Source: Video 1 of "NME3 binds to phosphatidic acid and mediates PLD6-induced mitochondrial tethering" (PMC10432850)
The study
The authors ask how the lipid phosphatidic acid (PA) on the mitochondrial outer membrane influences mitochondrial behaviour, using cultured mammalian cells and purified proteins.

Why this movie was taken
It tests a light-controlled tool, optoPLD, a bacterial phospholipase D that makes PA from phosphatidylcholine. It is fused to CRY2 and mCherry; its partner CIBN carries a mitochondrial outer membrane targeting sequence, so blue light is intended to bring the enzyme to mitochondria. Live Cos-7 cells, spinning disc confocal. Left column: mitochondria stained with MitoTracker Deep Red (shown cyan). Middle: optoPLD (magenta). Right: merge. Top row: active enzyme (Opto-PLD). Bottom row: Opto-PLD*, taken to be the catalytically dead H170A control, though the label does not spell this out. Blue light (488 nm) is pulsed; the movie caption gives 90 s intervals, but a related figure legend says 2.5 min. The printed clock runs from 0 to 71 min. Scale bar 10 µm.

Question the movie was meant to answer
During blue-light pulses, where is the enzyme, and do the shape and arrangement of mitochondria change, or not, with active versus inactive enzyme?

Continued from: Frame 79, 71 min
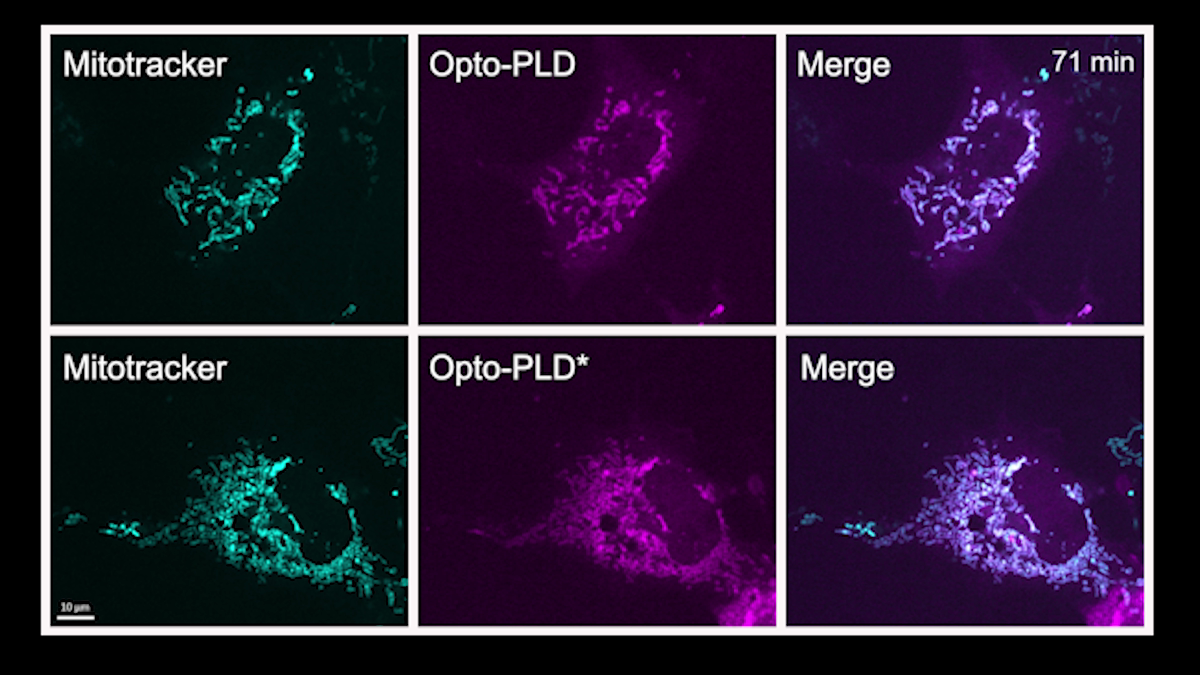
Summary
OptoPLD uses blue light to bind CRY2 to CIBN on the outer mitochondrial membrane, placing a phospholipase D where it could turn phosphatidylcholine into PA. At 0 min both enzymes are mostly diffuse, with a faint mitochondrial pattern already present. By 2 min both strongly trace mitochondria, and they stay there to 71 min, probably because repeated pulses renew the binding. The presumed dead enzyme moves just as readily, so recruitment does not appear to need catalysis.

With active enzyme, mitochondria withdraw from the cell margins, mostly within the first 30 min at the lower tip, while the cell keeps its area. They gather near the probable nucleus in a coarse arc at 33 min, a thick wedge with winding tubules at 53 min, a nearly complete ring at 63 min and a thick band at 71 min. Each grouping forms and loosens, which fits reversible adhesion or inward transport better than stable fusion. The control's mitochondria become shorter and finer. Its upper process empties by 23 min as mitochondria move outward past the field edge, and its left process keeps only a few. The rest stay dense but also draw in somewhat.

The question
The movie answers the location question clearly: both enzymes are mostly diffuse at 0 min, and on mitochondria by 2 min and through 71 min (compare 0 and 15 min).

It answers the shape and arrangement question only partly. The active-enzyme cell's mitochondria cluster near the probable nucleus (33, 53, 63 and 71 min) without clear, lasting elongation; their spread falls about 14%. In the control's cell body it falls 6 to 9%, with less coarse clumping, so the difference is one of degree. A neighbour without visible mCherry also goes from long threads (15 and 23 min) to compact tangles (33 min), so bunching is not unique to the enzyme. The contrast fits a catalytic, probably PA-dependent, effect. One cell per condition, different starting networks, focus shifts, possible enzyme activity before the light and no PA sensor mean that the movie alone cannot establish the cause.

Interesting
First, active-enzyme mitochondria bunch and separate repeatedly (33 to 71 min). PA might create reversible tethers without completing fusion; NME3 is reported to bind PA at mitochondrial tips and tether mitochondria (PMC10938004). Confidence is moderate for bunching, low for mechanism. Photoactivatable matrix GFP would test content mixing, electron microscopy would show contacts, and depleting NME3 or mitofusins would test for tethers.

Second, mitochondria withdraw from the active-enzyme cell's lower tip and opposite margin while mCherry haze shows the cytoplasm still there (33 and 53 min). Confidence is high that the cell edge did not retract with them, low that transport, perhaps by dynein, is the cause. A membrane marker, z-stacks and dynein inhibition would test this.

Third, round voids exclude diffuse mCherry in both cells at 0 min, and the largest, in the control, persists to 71 min with mitochondria packed around it. They are probably vacuoles or large lipid droplets, which would shape mitochondrial arrangement independently of PLD. Confidence is high that mitochondria are excluded, low on identity. BODIPY and endolysosomal dyes could identify them.

